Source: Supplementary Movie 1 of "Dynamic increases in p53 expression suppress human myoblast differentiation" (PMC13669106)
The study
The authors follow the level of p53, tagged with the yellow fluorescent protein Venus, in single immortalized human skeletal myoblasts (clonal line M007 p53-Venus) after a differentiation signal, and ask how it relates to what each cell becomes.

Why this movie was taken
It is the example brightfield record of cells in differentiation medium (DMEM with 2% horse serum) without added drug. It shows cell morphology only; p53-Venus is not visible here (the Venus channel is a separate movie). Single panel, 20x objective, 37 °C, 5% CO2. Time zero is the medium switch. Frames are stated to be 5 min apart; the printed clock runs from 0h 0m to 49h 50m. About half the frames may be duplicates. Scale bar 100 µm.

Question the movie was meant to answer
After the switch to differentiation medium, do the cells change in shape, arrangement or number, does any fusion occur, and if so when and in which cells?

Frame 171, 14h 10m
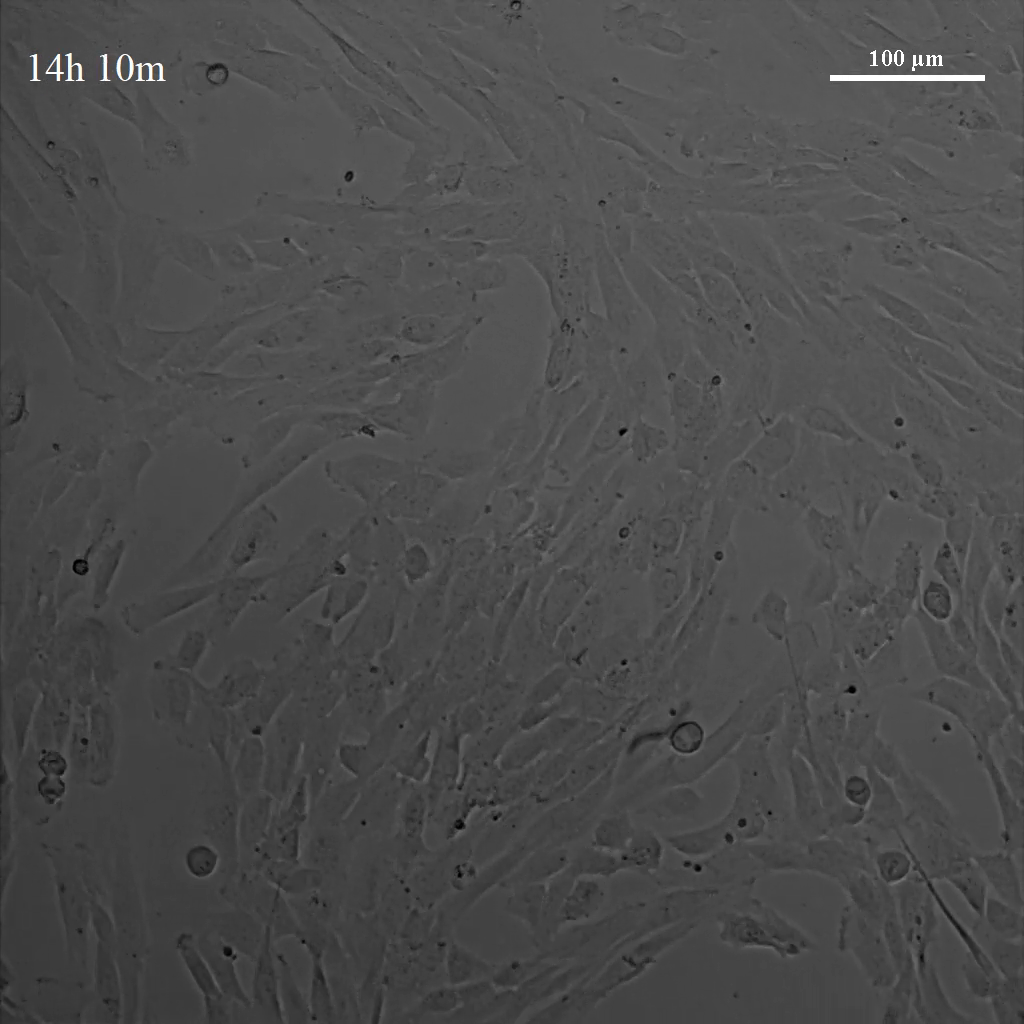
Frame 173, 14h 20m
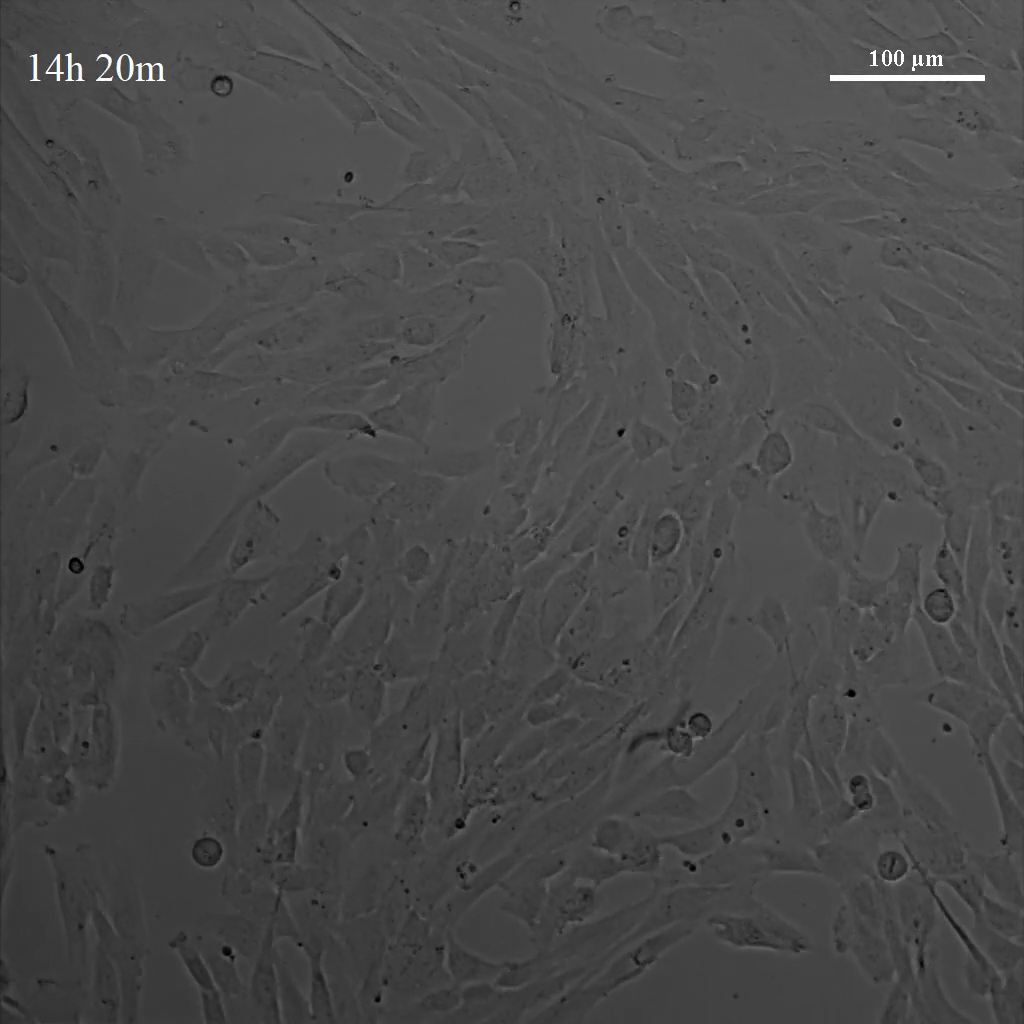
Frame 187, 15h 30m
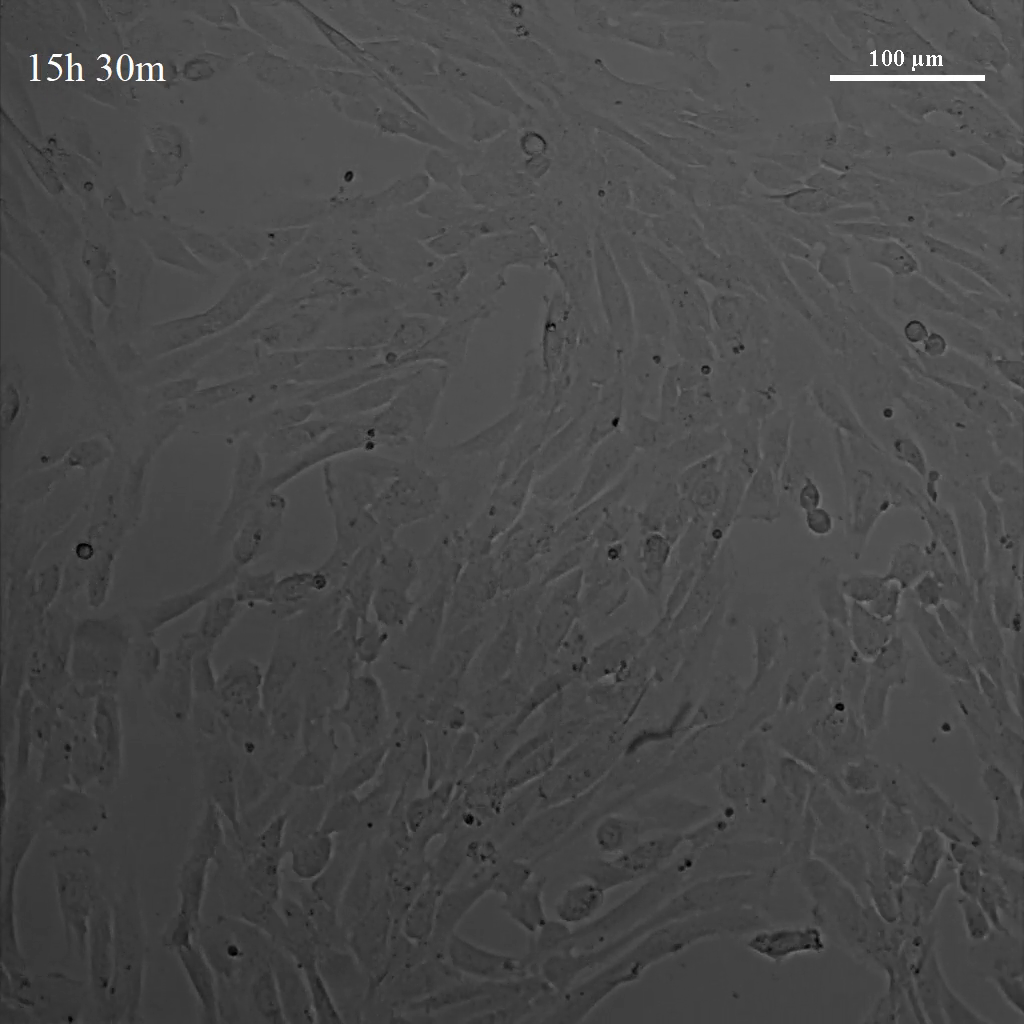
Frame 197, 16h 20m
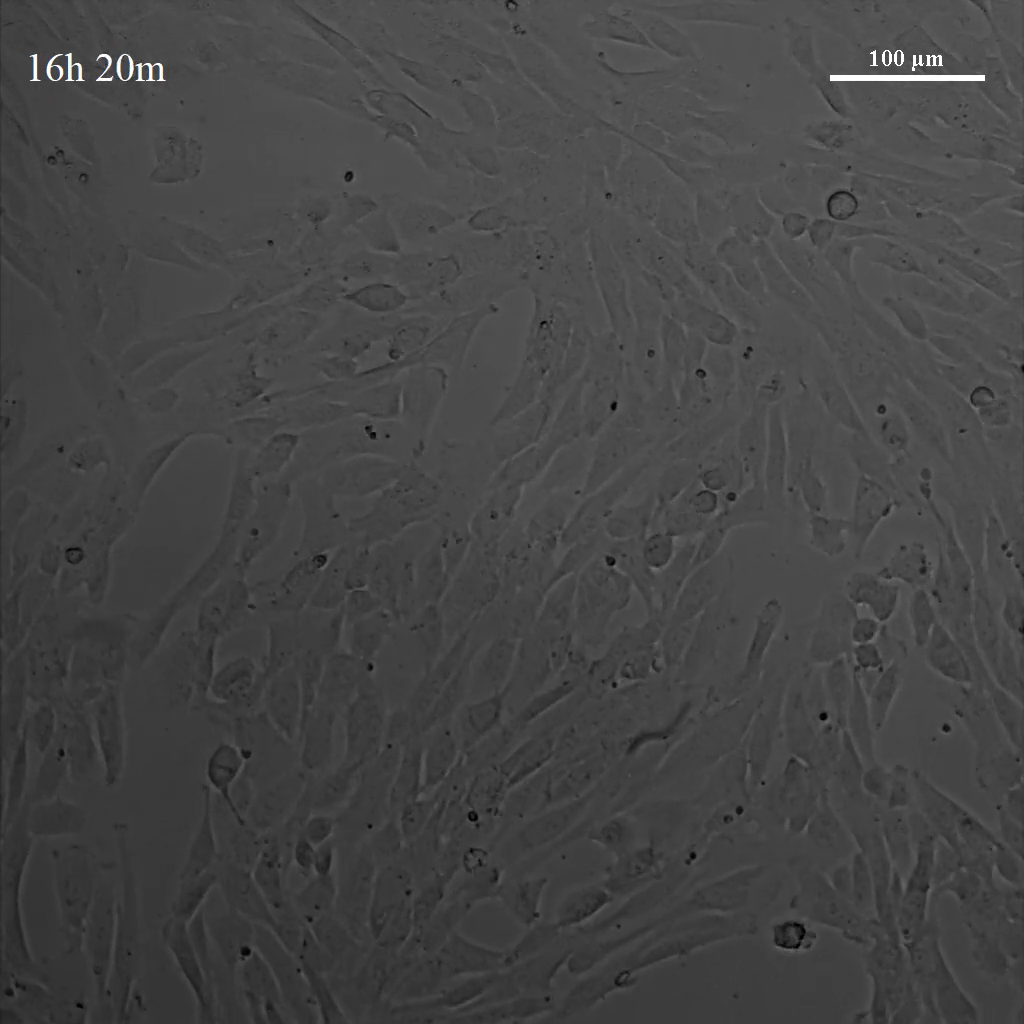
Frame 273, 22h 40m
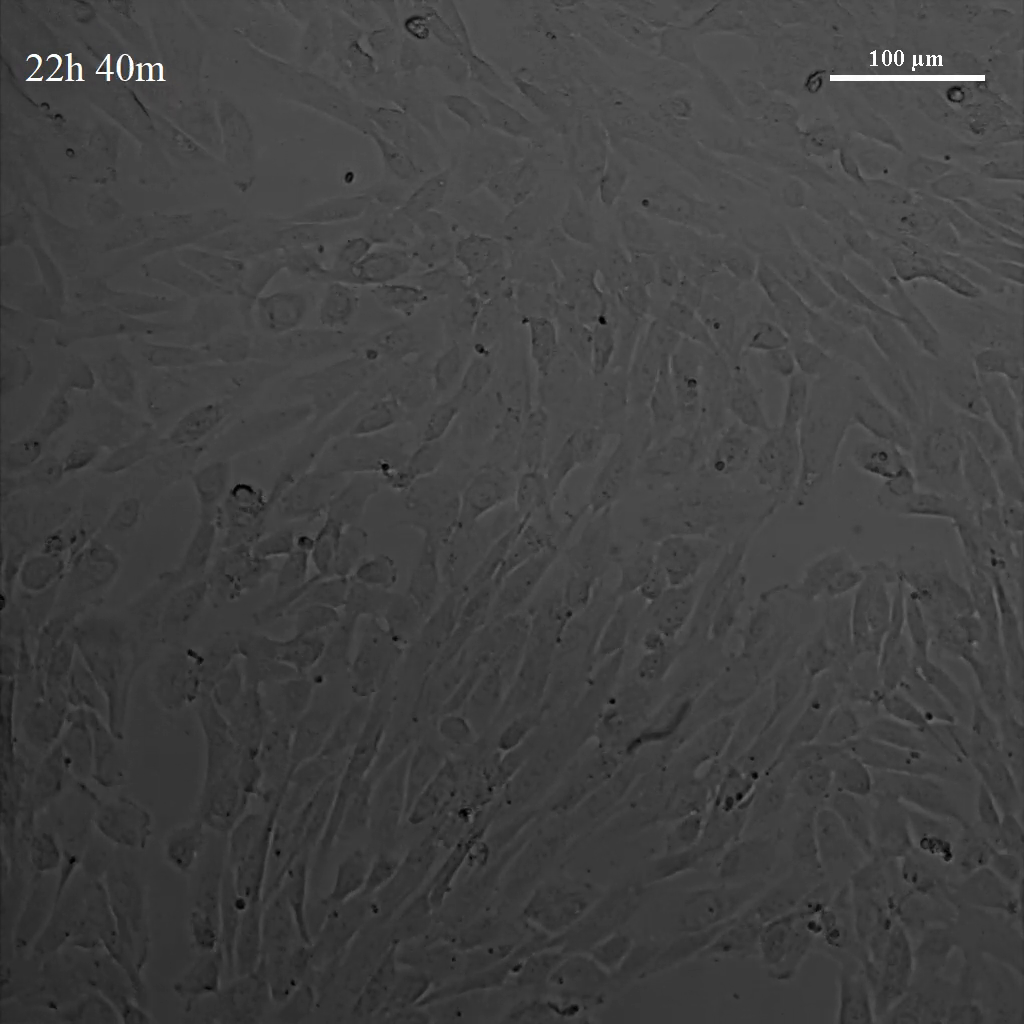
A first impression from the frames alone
A mitosis lasting over two hours beside neighbours that take about half an hour. Seen: this cell rounds around 16h, stays about 20 µm across and only seems to split near 18h0. Another cell goes from sphere to two bodies in about 25 min. Known: in other human cells, overlong mitosis activates p53 through the 53BP1-USP28 mitotic stopwatch. Inference: mitotic duration could be an unconsidered source of the cell-to-cell p53 differences the study follows, and could bias daughters towards arrest, death or reserve fate.

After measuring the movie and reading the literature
One myoblast stays rounded two hours before dividing
In a dish of human muscle precursor cells, one of 57 dividing cells that were timed stayed rounded for about two hours before splitting in two, against a typical half hour; whether this delay changes p53 or the fate of its daughters is untested.

What could not be tested comes first. There is no chromatin label, the daughters are lost once they flatten (about frame 240), and no matched control exists for their p53 signal. So the link from a long mitosis to p53 or fate is untested.

The first reader was right about what is in the frames. One cell in the upper right retracts from the layer, is a sphere at frame 193 (16h0m), and stays one sphere until it elongates at 216 and becomes two bodies at 217 (18h0m). Its neighbour rounds at the same time, shows a plate at 193-194 and has split by 195-196.

To ask how odd this is, I timed 56 other divisions in frames 1-330 by eye: median 30 min, range 15-70. The index cell, at 120 min, is 1 of 57. About 15 divisions in the Nutlin movie include none of two hours.

The split could be blebbing death. For death: the bodies are irregular at 217-218, the remaining sphere shrinks from about 0.47 to about 0.34 of the mother's fitted volume, and the second daughter is not seen to spread. For division: the remaining sphere flattens back into the layer at 235-239, and an ordinary 40-min division at frames 155-180 goes through the same sequence, with one daughter visibly spreading while the other sits on top. I favour division. Because no plate is seen in the index cell, part of the two hours may precede mitosis.

Movie 2 is the same field, shifted by 26 pixels, so p53-Venus could be read on this cell. It is visible but unexceptional: exceeded in 7 of 39 other mitoses, 5 of them among the 24 later ones, and flat during the two hours. The step at frame 196 coincides with a jump in the video. The rounded daughter reads higher, without a control. A weak duration-Venus correlation (rho 0.32, p 0.045) is exploratory and is not significant in the later cells.

The source paper, as far as I could read it, does not report mitotic duration. Its p53-high cells are enriched in G2/M, whereas a timer predicts G1 arrest. Only 3 of 57 divisions last an hour or more, so a timer is unlikely to be a major source of p53 differences here. Spontaneous long mitoses with p53-dependent arrest are documented in RPE1 cells (PMC11821534); I found no test in myoblasts. All that is left as new is one example in one myoblast.

Caution: the paper says 20-min imaging, the legend and clock 5 min. The ratio survives either way; the absolute minutes do not.

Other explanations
1. Death or fragmentation at 217: supported by irregular bright bodies and shrinkage; opposed by the re-spreading at 235-239 and the matching ordinary division. About 0.08.
2. Two successive or floating cells: opposed by frame-by-frame continuity and visible retraction from the layer. About 0.02.
3. Rounded and loosely attached in G2 or interphase before entering mitosis: no plate seen for two hours, consistent with this; no chromatin label to exclude it. About 0.15.
4. Clock or frame artefact: opposed by the neighbour and 56 others on the same clock. Below 0.01.
Separate question, p53 stopwatch: the needed tests (daughter p53 against matched daughters, daughter fate, USP28 or 53BP1 loss) could not be done here. Movie 2 registers on Movie 1 at dx 26, dy 0. Against a p53 effect: Venus contrast during the long mitosis is 2.3, exceeded in 5 of 24 later mitoses and in 7 of all 39 others, and it is roughly flat (1.8-2.6) over frames 197-213; its step from 1.2 to 2.4 falls on frame 196, where the video itself jumps. For it: the round daughter reads 3.8, but without a matched control and with rounding and compression as ready causes; a duration-Venus correlation in the others, rho 0.32, p 0.045 (39 cells), was exploratory, uncorrected for position or time, and not significant in the 24 later cells (p 0.076).

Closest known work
Nearest, opened by keyword: PMC11821534, hTERT-RPE1 cells under normal growth; mean mitosis 50 min, and 75% of p53 wild-type cells spending over 60 min arrest in G1. Same: spontaneous long mitoses in unperturbed human cells. Differs: they measured the consequence; here one myoblast in differentiation medium, consequence not measured. Left as new: only the cell type, in one cell.
PMC11466822, opened by keyword: review of the mitotic surveillance pathway.
PMC3712004, opened by keyword: live C2 myoblasts at 15-min intervals; division continues after differentiation medium; the passages seen do not report mitotic duration.
PMC4946878 and PMC5918193: abstract openings only; 53BP1-USP28 upstream of p53, and p53 favouring myoblast quiescence.
Searches in checks returned no test of the timer in myoblasts; that is a limited search.

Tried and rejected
A ring fit seeded at a wrong position gave wrong values before frame 203; replaced by ring detection. Automatic track length as mitotic duration picks up debris, clock digits and dead cells; replaced by scoring by eye. A search for other small dark spheres to match the daughter's Venus reading found none, so that reading has no control and the search had no positive case. The first Movie 3 survey printed no numbers and was redone. Daughters could not be followed past about frame 240.

